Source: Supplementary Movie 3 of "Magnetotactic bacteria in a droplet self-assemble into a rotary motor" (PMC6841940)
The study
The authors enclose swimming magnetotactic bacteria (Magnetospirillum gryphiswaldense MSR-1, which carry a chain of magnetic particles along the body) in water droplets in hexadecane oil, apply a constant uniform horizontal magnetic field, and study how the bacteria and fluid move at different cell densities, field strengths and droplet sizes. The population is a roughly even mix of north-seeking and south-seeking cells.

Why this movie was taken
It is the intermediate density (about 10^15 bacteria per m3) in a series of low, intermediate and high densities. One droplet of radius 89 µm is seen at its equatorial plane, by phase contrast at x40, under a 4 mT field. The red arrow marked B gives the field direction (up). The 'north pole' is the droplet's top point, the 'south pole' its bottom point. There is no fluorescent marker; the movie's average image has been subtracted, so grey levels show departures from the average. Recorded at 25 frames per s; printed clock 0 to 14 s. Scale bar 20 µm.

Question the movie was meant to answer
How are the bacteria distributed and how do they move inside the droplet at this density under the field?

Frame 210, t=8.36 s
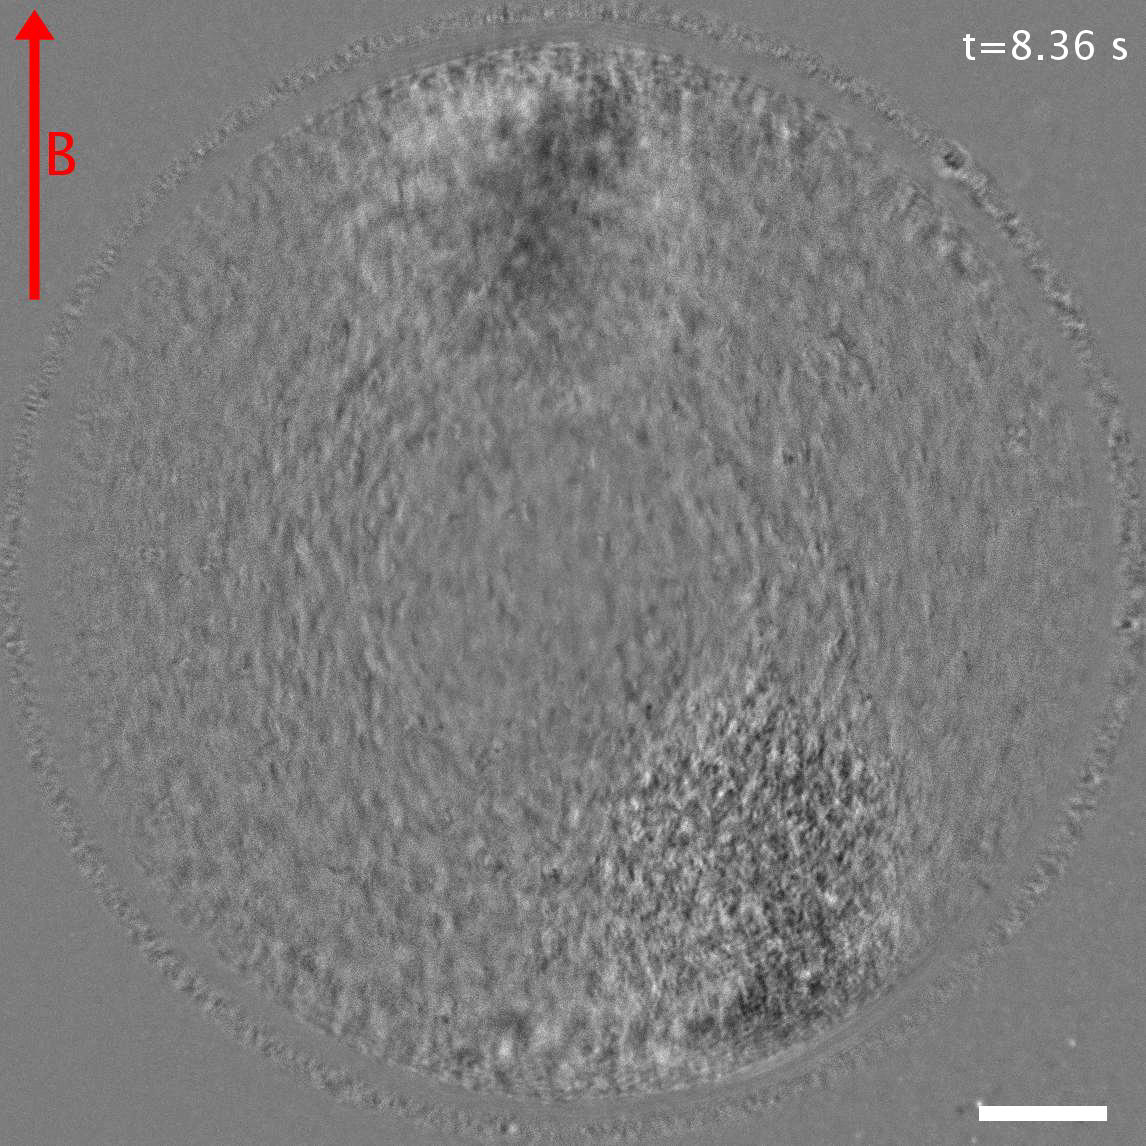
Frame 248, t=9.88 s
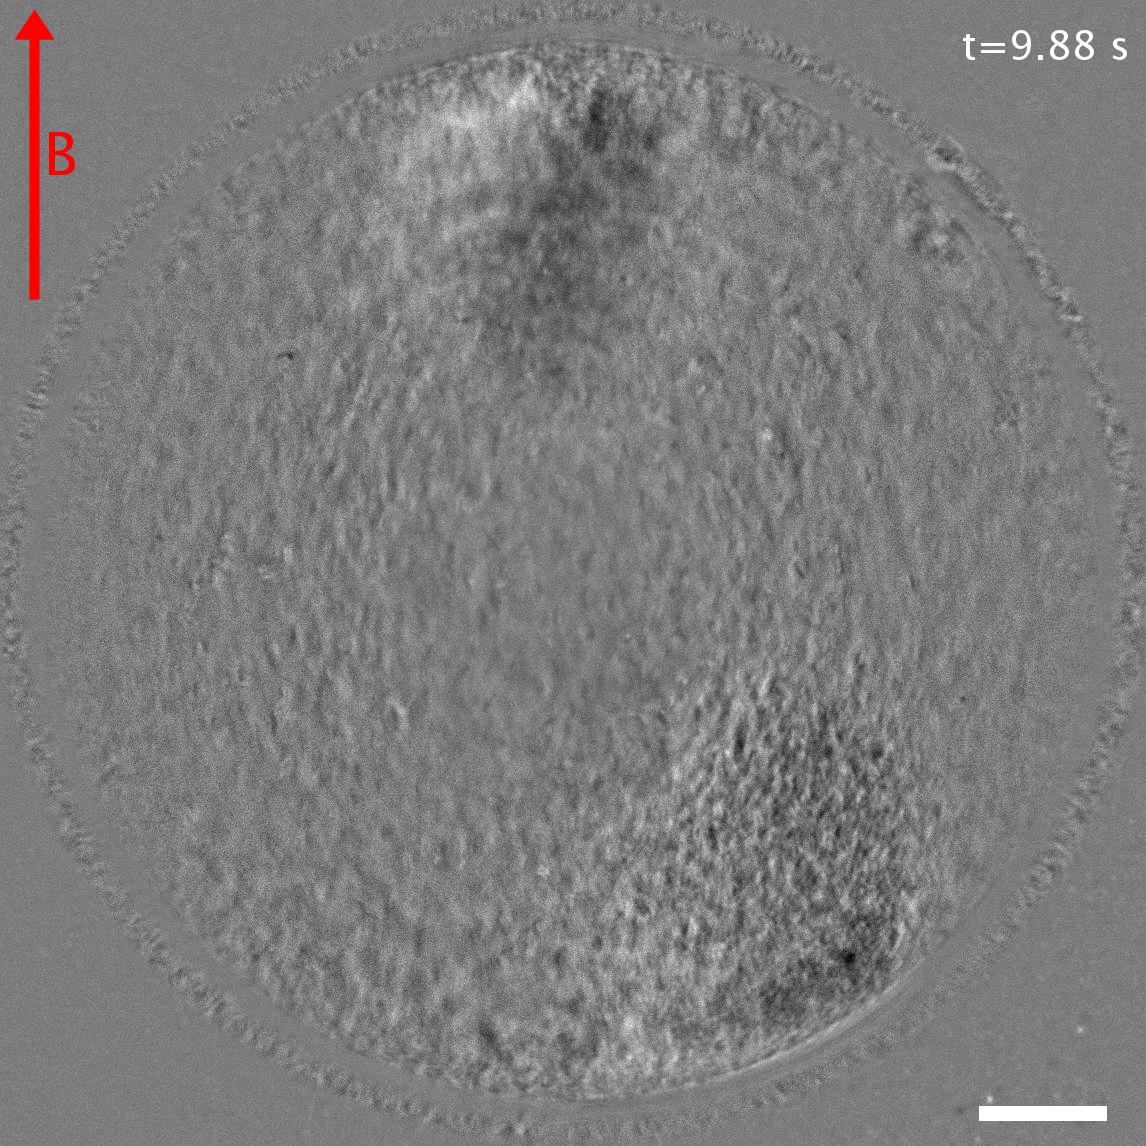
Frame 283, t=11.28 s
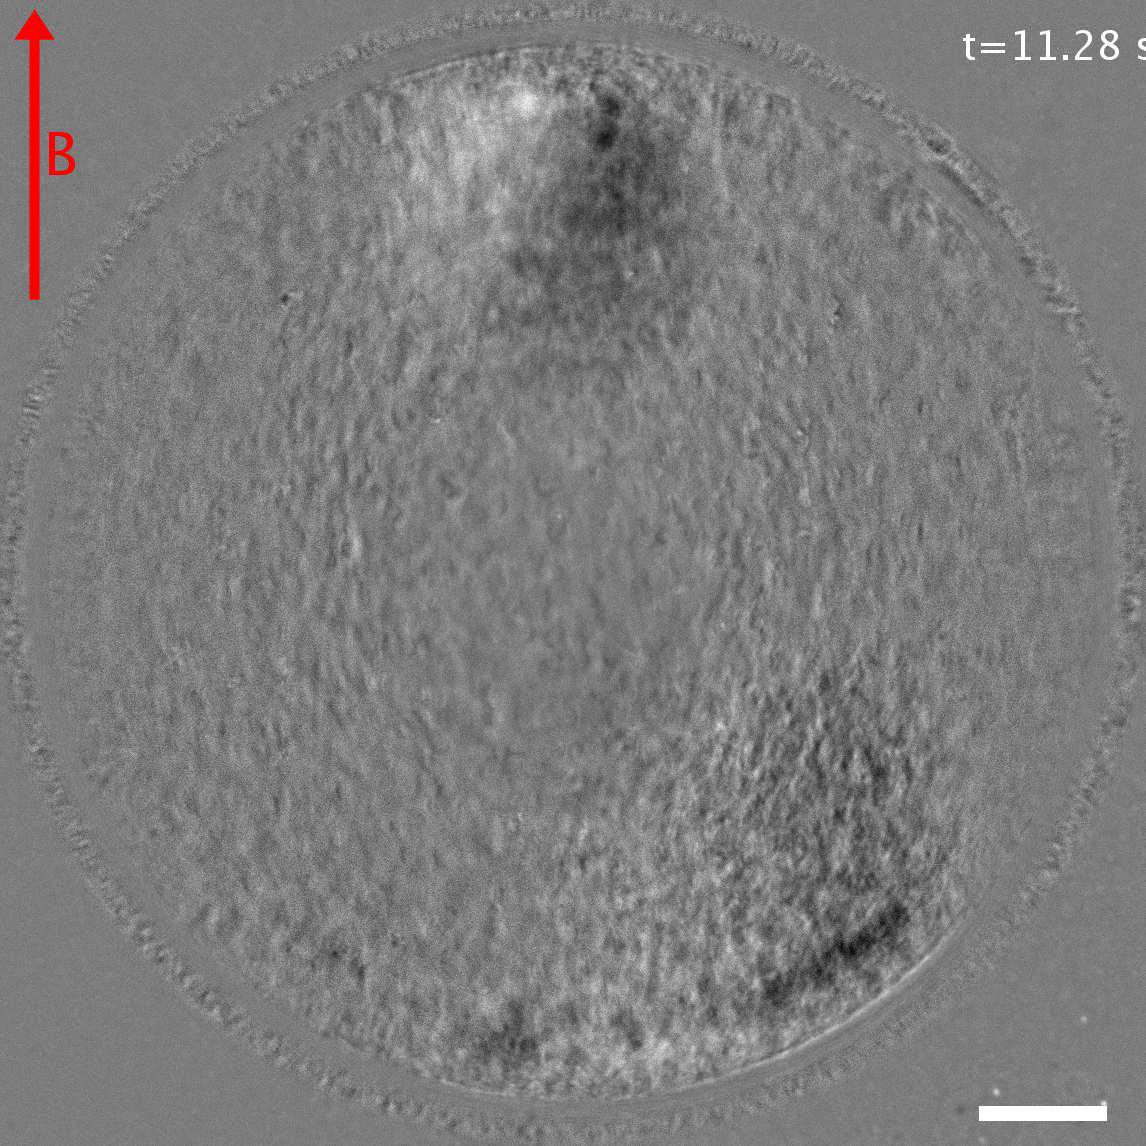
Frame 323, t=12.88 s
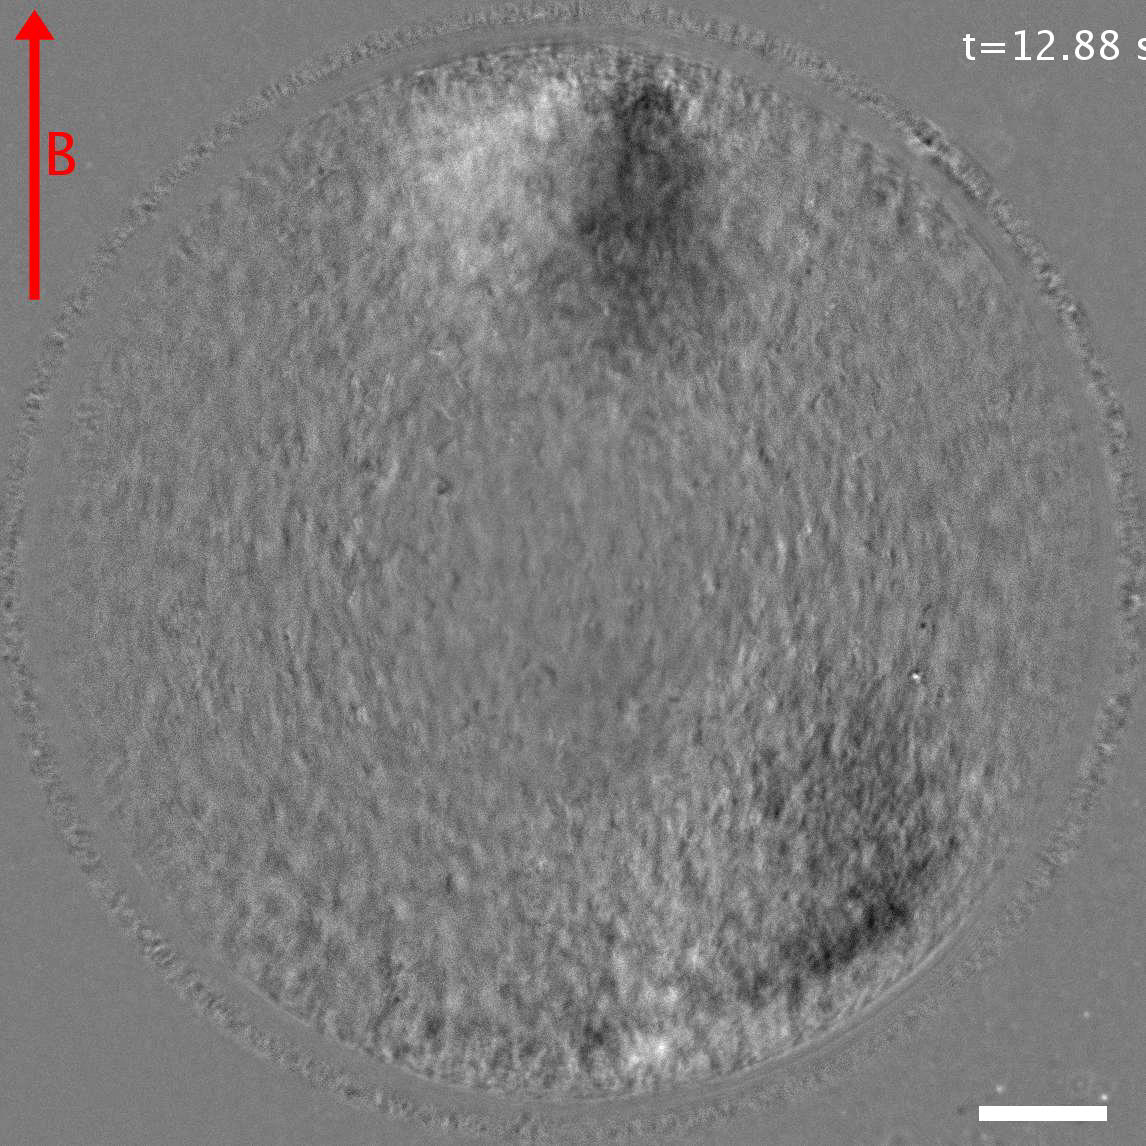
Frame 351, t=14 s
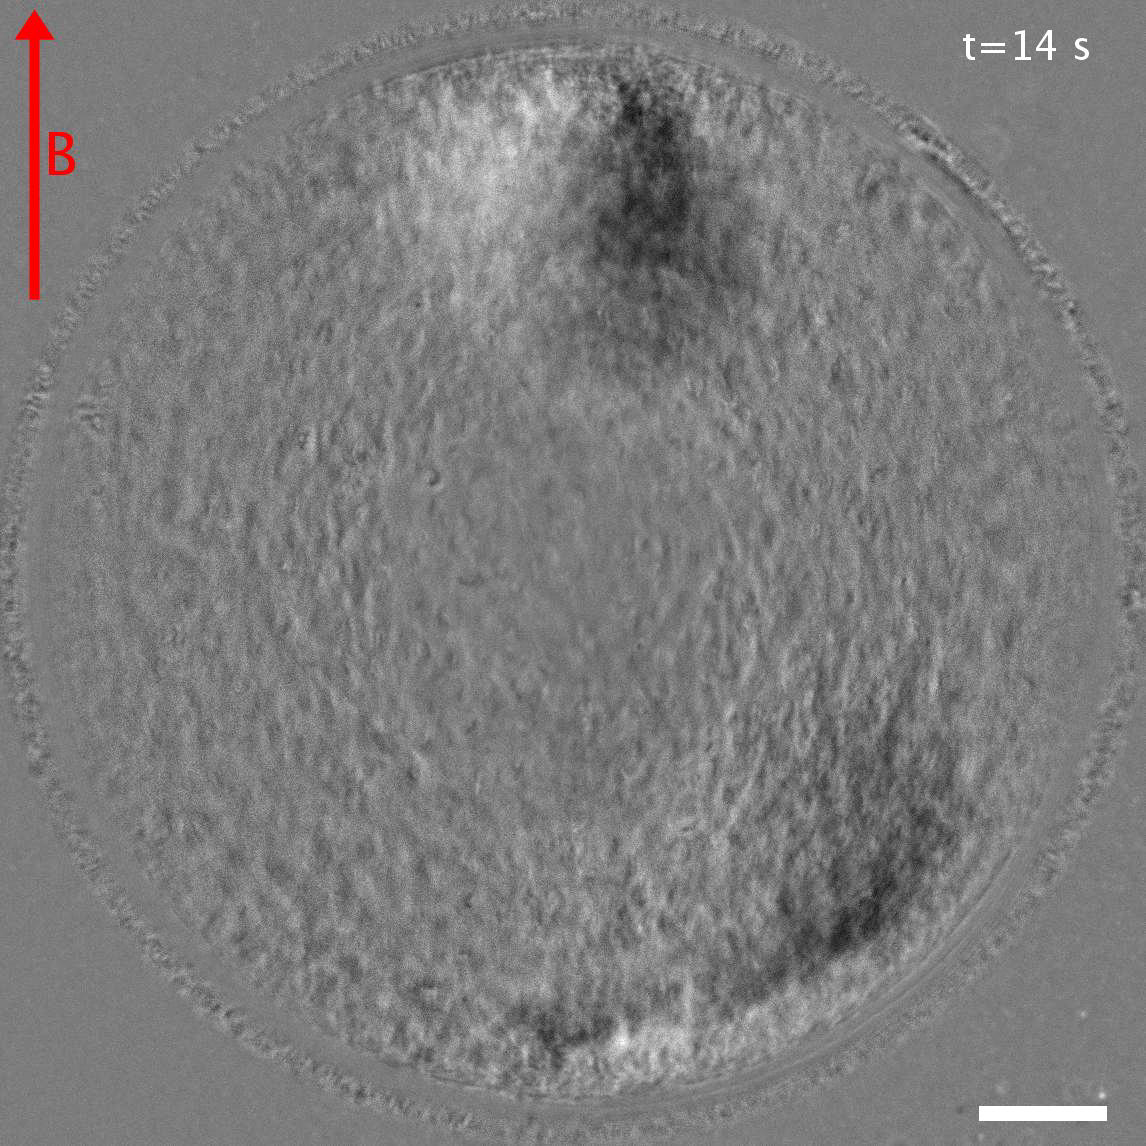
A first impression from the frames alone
South-seekers stay on, and keep climbing, a wall slope that should send them back to their pole. Frames: the crowd ends centred roughly 30 to 35 degrees of arc from the south pole (my rough reading). Its leading end is still advancing after the inward jet and the bulk rotation have faded. Established: a uniform field gives torque but no net force, and a cell pointing along the field against a sloped wall has a swimming component along the wall toward the pole. Inference: at typical MSR-1 speeds that component should return the crowd within seconds, so something must balance it. Candidates are rightward wall inflow feeding the crowd, cells tilted off the field by shear or by contact with the interface, or new arrivals at the leading end while older cells leave. The climb outlasts the visible jet and rotation, so the larger vortex is not a sufficient explanation.

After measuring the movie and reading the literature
Bacterial cloud drifts with droplet flow, then stops
In one droplet, a dark cloud of magnetic bacteria drifts about 40 degrees round from the south pole along with the local flow, and stops as that flow dies away, when texture next to the wall is moving back toward the pole.

The tests that would settle this, passive beads, tracked cells, a z-stack or a field switch, are not in the movie, and only one droplet at this density was filmed. What follows is what the pixels can show.

The first reader saw south-seeking bacteria end well up the right-hand wall and asked what stops them sliding back. The drift is real. The dark patch goes from 5° to about 42° from the south pole at roughly 5 µm/s. Subtracting the average image does not create this, and motion energy, immune to the subtraction, follows it until about 11 s.

The puzzle built on it does not hold. The climb does not clearly outlast the rotation: rotation falls from 3.1 to 0.3 µm/s and the patch stalls in the same last seconds. The patch is not against the wall; its darkest point retreats from about 8 to 13 µm inside it, while the sharpest wall cells at the end lie around the pole. And at the patch's own depth, texture moves away from the pole with it during the climb: 58 of 96 estimates away, 2 toward and 36 ambiguous between 3 and 11.6 s. In the last epoch the wall layer runs back toward the pole, 12 of 12 estimates nearest the wall and 9 of 12 in the next layer.

So the simplest account is that the recirculating flow carries the cloud up, and the return appears once that flow dies. That the moving texture is swimming cells rather than fluid is inferred. Three results limit this. The measured flow (0.8-4.0 µm/s) is slower than the cloud. Near the wall, motion was mixed at 3-9 s. Poleward motion on part of that slope was already present at 0-3 s, before the cloud arrived. Arrival of new cells probably contributes, and the cloud may partly leave focus, since it darkens while losing grain.

The source paper largely covers this. It describes unstable accumulation with episodic jets at this density and poleward swimming along the wall in the rotating motor. In the review file the authors say the jets 'change position continuously as can be seen in the Supplementary Movie S3'. Single MSR-1 cells show the same wall-against-field contest, and plume instability of wall-gathered cells is known.

Neither of two testable movies drifts: polar crowds stay fixed at low density and show no steady drift at high density. What remains new is a set of numbers and a hint, in one epoch, of a counter-sliding wall layer.

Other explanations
1. Cloud partly leaves the focal plane, its late darkness being an out-of-focus shadow. For: at 10-14 s it darkens (113 to 103) while fine grain falls 9.0 to 5.5 and motion energy 505 to 341; the ridge retreats from the wall. Against: no z-stack; slower or sparser in-focus cells would do the same. Probability 0.5 as a contributor, compatible with the main explanation.
2. Pattern moving by exchange of cells (arrivals ahead, sliding behind). For: outward texture above the cloud, late poleward wall texture. Against: at cloud depth texture moves with the cloud, so exchange is not required. Probability 0.3 as the main cause, 0.6 as a contributor.
3. First reader: cells held on the slope by an unexplained balance. Against: the flow at cloud depth carries it, and the wall layer returns at the end. Not fully excluded for 3-9 s near the wall, where motion is mixed. Probability 0.1.
4. Cloud circling its pole at fixed distance. Against: polar angle from the darkest point is about 25° early, 50° late (my geometry). Probability 0.1.
5. Stuck or dead cells. Against: the patch moves and its texture decorrelates as in other motile regions (lag-2 autocorrelation 0.09-0.21). Probability 0.03.
6. Mean subtraction: cannot create the drift, but can hide steady cells at the pole. Probability 0.05 for the drift.

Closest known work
PMC6841940 (source, opened) is nearest: unstable jets that change position in this very movie, off-pole recirculation, poleward swimming along the wall. Left as new: only the numbers (5 to 42°, about 5 µm/s) and the depth-resolved texture motion.
PMC9365388 (opened, passages): single MSR-1 in circular traps follow walls against the field and make U-turns by competition of wall and magnetic torque. Same competition; single cells, up to 0.5 mT, no collective flow.
PMC7419309 (opened, passages): AMB-1 gathered at a wall by a field form plumes that cluster into convection cells. Same kind of instability; flat capillary walls.
PMC12440351 (abstract only): magnetotactic cells scatter from pore walls; no drifting crowd.

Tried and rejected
My own earlier reading, that cloud and cells move in opposite directions throughout, failed the depth test: at cloud depth texture moves with the cloud. Mean-subtraction bias. Global focus or brightness drift. PIV failure: control recovered, shuffled frames incoherent. First polar PIV was quantised at 2 µm/s and repeated. First Movie 4 circle was off-centre and replaced. Fixed-distance circling (geometry). Six literature searches found no closer result.

